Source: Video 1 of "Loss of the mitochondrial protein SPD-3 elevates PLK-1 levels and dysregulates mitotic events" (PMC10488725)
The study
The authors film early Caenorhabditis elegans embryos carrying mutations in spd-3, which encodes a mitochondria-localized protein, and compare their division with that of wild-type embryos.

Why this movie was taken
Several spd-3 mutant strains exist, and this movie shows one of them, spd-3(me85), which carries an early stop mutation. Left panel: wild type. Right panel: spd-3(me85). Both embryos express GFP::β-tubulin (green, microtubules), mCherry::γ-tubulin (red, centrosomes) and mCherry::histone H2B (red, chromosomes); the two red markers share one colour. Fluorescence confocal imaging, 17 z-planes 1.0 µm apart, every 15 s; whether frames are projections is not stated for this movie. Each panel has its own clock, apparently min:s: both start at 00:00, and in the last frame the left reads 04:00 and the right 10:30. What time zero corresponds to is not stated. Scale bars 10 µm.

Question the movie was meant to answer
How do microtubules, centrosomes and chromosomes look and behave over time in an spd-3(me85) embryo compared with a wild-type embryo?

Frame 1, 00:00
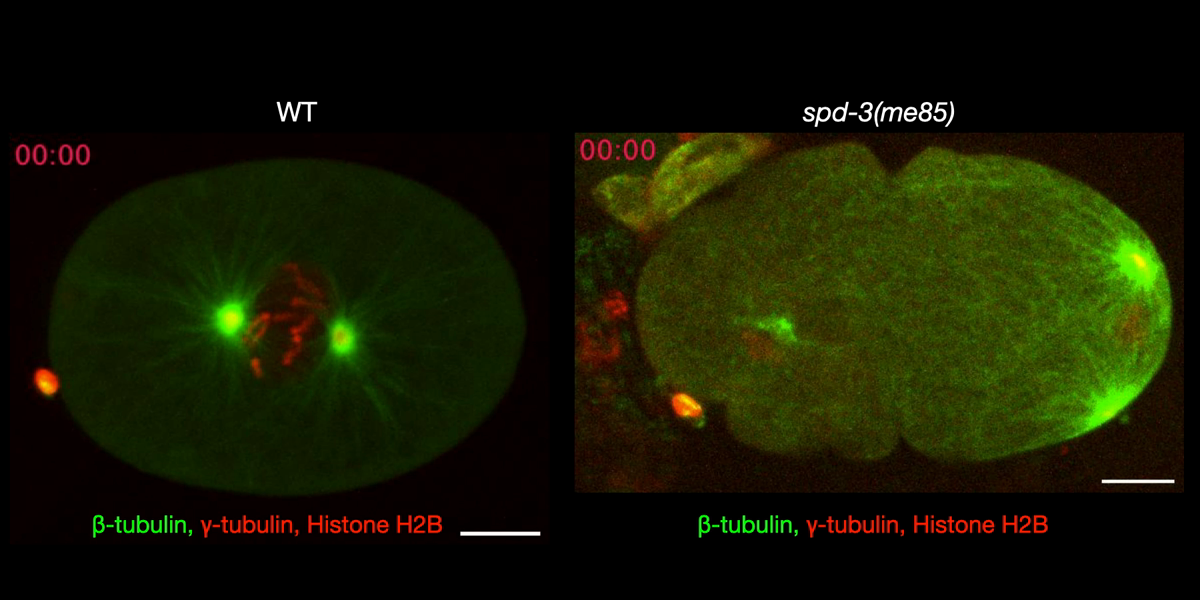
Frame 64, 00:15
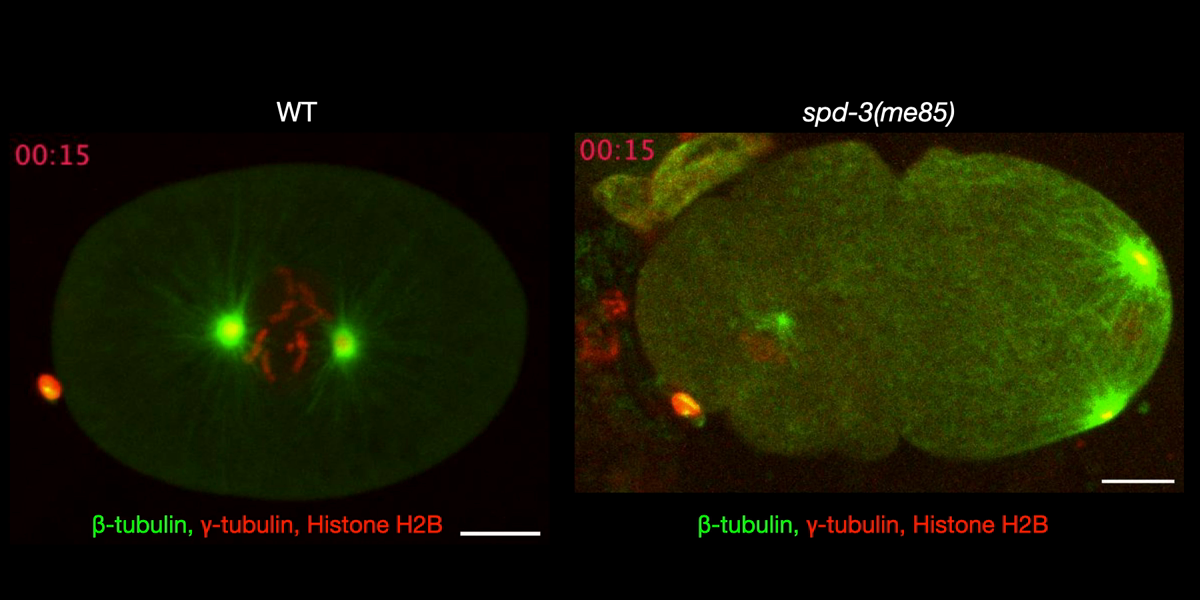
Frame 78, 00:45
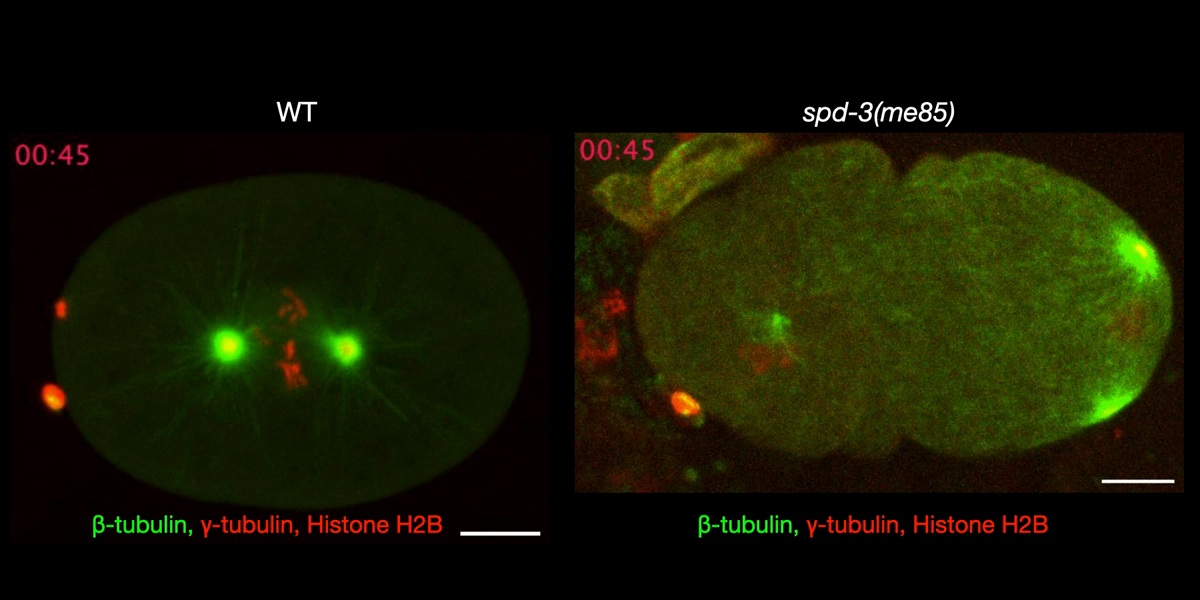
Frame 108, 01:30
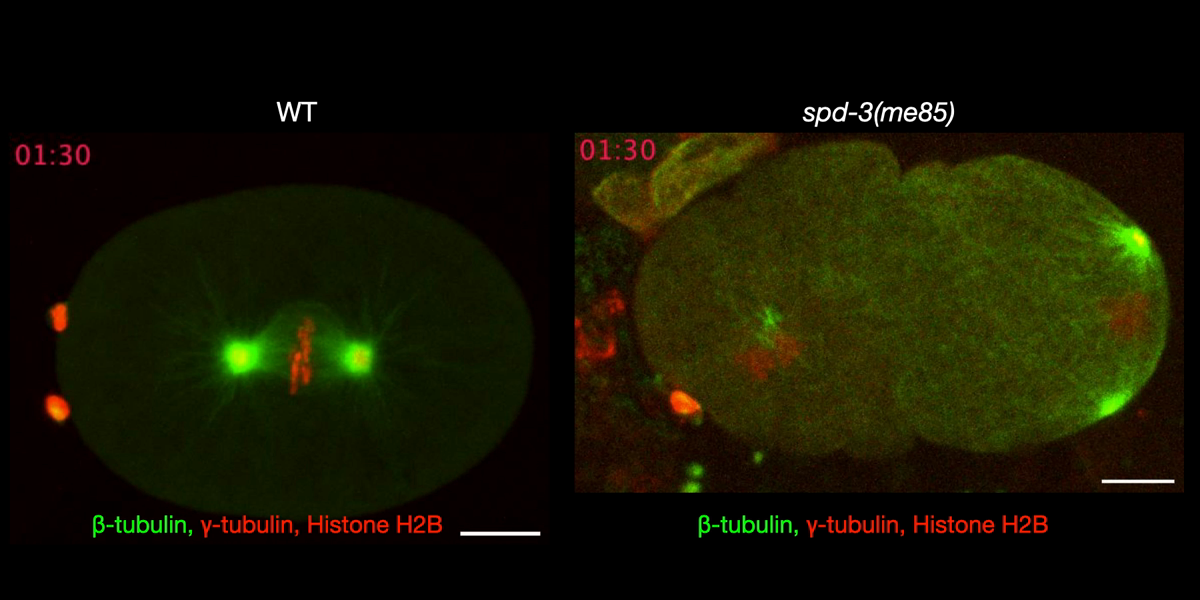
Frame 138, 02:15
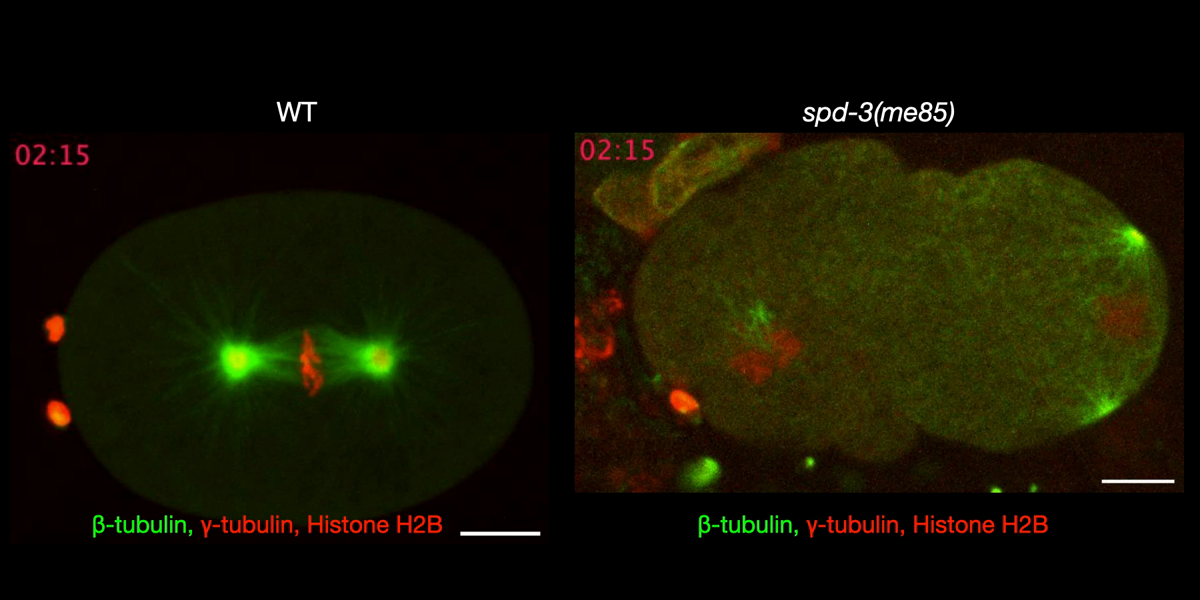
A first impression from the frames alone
Tubulin strands, possibly a meiotic spindle remnant, persist into the pronuclear stage and point to a polar-body-like body. Seen: A compact then hooked and lengthening tubulin structure sits beside the maternal chromatin from 00:00. By 04:00-04:30 it points to a histone-positive body emerging at the anterior cortex, then fades. It has no aster or clear gamma-tubulin core. Established: The acentrosomal meiotic spindle is normally gone before large sperm asters, pronuclear growth and pseudocleavage. Inference: Meiotic spindle or midzone disassembly is delayed relative to the mitotic centrosome cycle, so the two microtubule programmes overlap in one cytoplasm. A bundle still tethering maternal chromatin to a polar body could also restrain the maternal pronucleus, which would be a second route to failed migration besides weak dynein.

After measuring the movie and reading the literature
Possible leftover meiotic spindle beside egg nuclei
In one spd-3(me85) worm embryo (1 of 1 filmed), a microtubule bundle that looks like leftover meiotic spindle stays beside two egg-derived nuclei for over four minutes while large sperm asters are present, and finally leads toward a polar-body-like cell; its origin was not filmed and nothing shows that it holds the egg nuclei back.

Three tests that the full claim needs could not be run: following the strand from meiosis, comparing a wild type of the same stage, and cutting the strand. What follows rests on one embryo.

A worm egg finishes two meiotic divisions on small spindles without centrosomes before the sperm asters grow and the pronuclei meet (established knowledge). The spd-3(me85) embryo in Video 1 seems to break this order. At 00:00 the posterior already has two large asters beside the paternal nucleus, and furrows are present. At the anterior a tubulin mass sits against maternal chromatin that resolves into two nuclei. A ridge measurement finds it above control cytoplasm in 18 of 18 time points to 04:15. The mass shrinks, hooks and opens into a V: the short arm meets the maternal nuclei and the longer arm points to a histone-positive body at the anterior cortex. That body has a tubulin-bright rim tapering toward the strand, as a second polar body still joined to the zygote would.

A leftover meiosis II spindle or midbody bundle is the best reading, inferred from form and contacts. Some results speak against it. The early mass lies about 18 um in plane from the anterior cortex; it has some red signal at first, which fades to background by 04:00; and the line to the polar body is seen for only about a minute. Microtubules made afresh around maternal chromatin remain possible.

Two parts of the first report need correction. The strand may not simply fade: a thin line beside the same body is visible from 09:15 to the end, clear in 4 of 6 time points. The panel behaves like a single plane, so growth, emergence and loss may be partly focus. And restraint of the maternal nuclei is unsupported: they shift slightly toward the posterior while the strand is present and toward the anterior after it leaves view. The paternal nucleus also stays near its own end, so a general motility defect suffices; a hidden tether is not excluded.

Delay is untested. All opened comparison movies begin after pronuclear meeting. Published films put the end of wild-type meiosis at about 29 min after spermatheca entry, but this movie has no such clock, so late meiosis and early centrosome growth look alike.

The paper cites this movie for severe meiotic defects without describing the strand, and Fig S1C does not show it. Perduring meiosis II spindles are known after cul-2 or zyg-11 depletion. What is left is a candidate new case of a known kind.

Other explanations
1. Microtubules nucleated anew by maternal chromatin or nuclear surface after meiosis (about 15%). For: fuzzy early form with arms, 18 um in plane from the anterior cortex, at the chromatin. Against: later narrow bundle with bright apex pointing to a polar-body-like cell.
2. A normal late midbody/spindle remnant that wild type would also show at this stage (about 25%; overlaps the main reading, since it concerns timing, not identity). For: no stage-matched control in any movie opened. Against: large asters, two sizeable maternal nuclei and over 4 min persistence (inference).
3. Centrosomal or sperm-aster microtubules (about 5%). For: some red signal early. Against: it fades to 0.5 SD; no continuity with the posterior asters.
4. Display, repeat-frame or noise artefact (under 2%). Against: smooth movement across 18 time points, absent from the control box. Focus drift and bleaching (background green 61 to about 30) do affect apparent length and loss.
5. Unextruded second polar body rather than an extruded, tethered one: compatible with the main reading, not resolved. Such bodies are described in gna-2.

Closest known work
NEAREST, PMC1635065 (opened): in utero tubulin::GFP films. Wild-type meiosis I+II spindle lasts 29 min; cul-2(RNAi) has a 'perdurant meiosis II spindle' still present at 36 min, and cul-2 or zyg-11 RNAi extend meiosis II to 60-75 min (citing Liu 2004 and Sonneville & Gonczy 2004, not opened). Same: meiosis II spindle outlasting its time. Differs: gene. LEFT AS NEW: a candidate case in spd-3, and a strand in line with both maternal nuclei and a polar-body-like cell while large sperm asters are present; none of the passages I read describes that.
PMC10775986 (opened): anaphase B spindles bend or break, with polar body errors, after double loss of BMK-1 with SPD-1 or KLP-19; tracked to pronuclei formation only.
PMC3649994 (opened): me85 has univalents at diakinesis and embryos with severe mitotic defects and detached centrosomes; no oocyte spindle remnant in the passages read.
PMC4154684 (opened): APC mutants arrest at metaphase I with partial polarity reversal.
PMC7571700, PMC8225387 (opened): polar body cytokinesis and midbody tube; spindle ultrastructure.
PMC7760350 (abstract only): tethered polar bodies in ascidians.

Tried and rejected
Tether as cause of failed maternal migration: no posterior movement after the strand left view, and a slight posterior shift while it was present. 'Strand gone after 04:45': a line beside the same body is visible at 09:15-10:30, so absence may be focus. A lasting gamma-tubulin core: red falls to 0.5 SD. oj35 as replication: films start too late. Automated nuclear areas after 06:15 and paternal values after 07:45 were discarded, as focus and thresholds fail. 'Extent' in a check from 02:45 includes a fixed bright speck near (655,377), so it was not used as length.

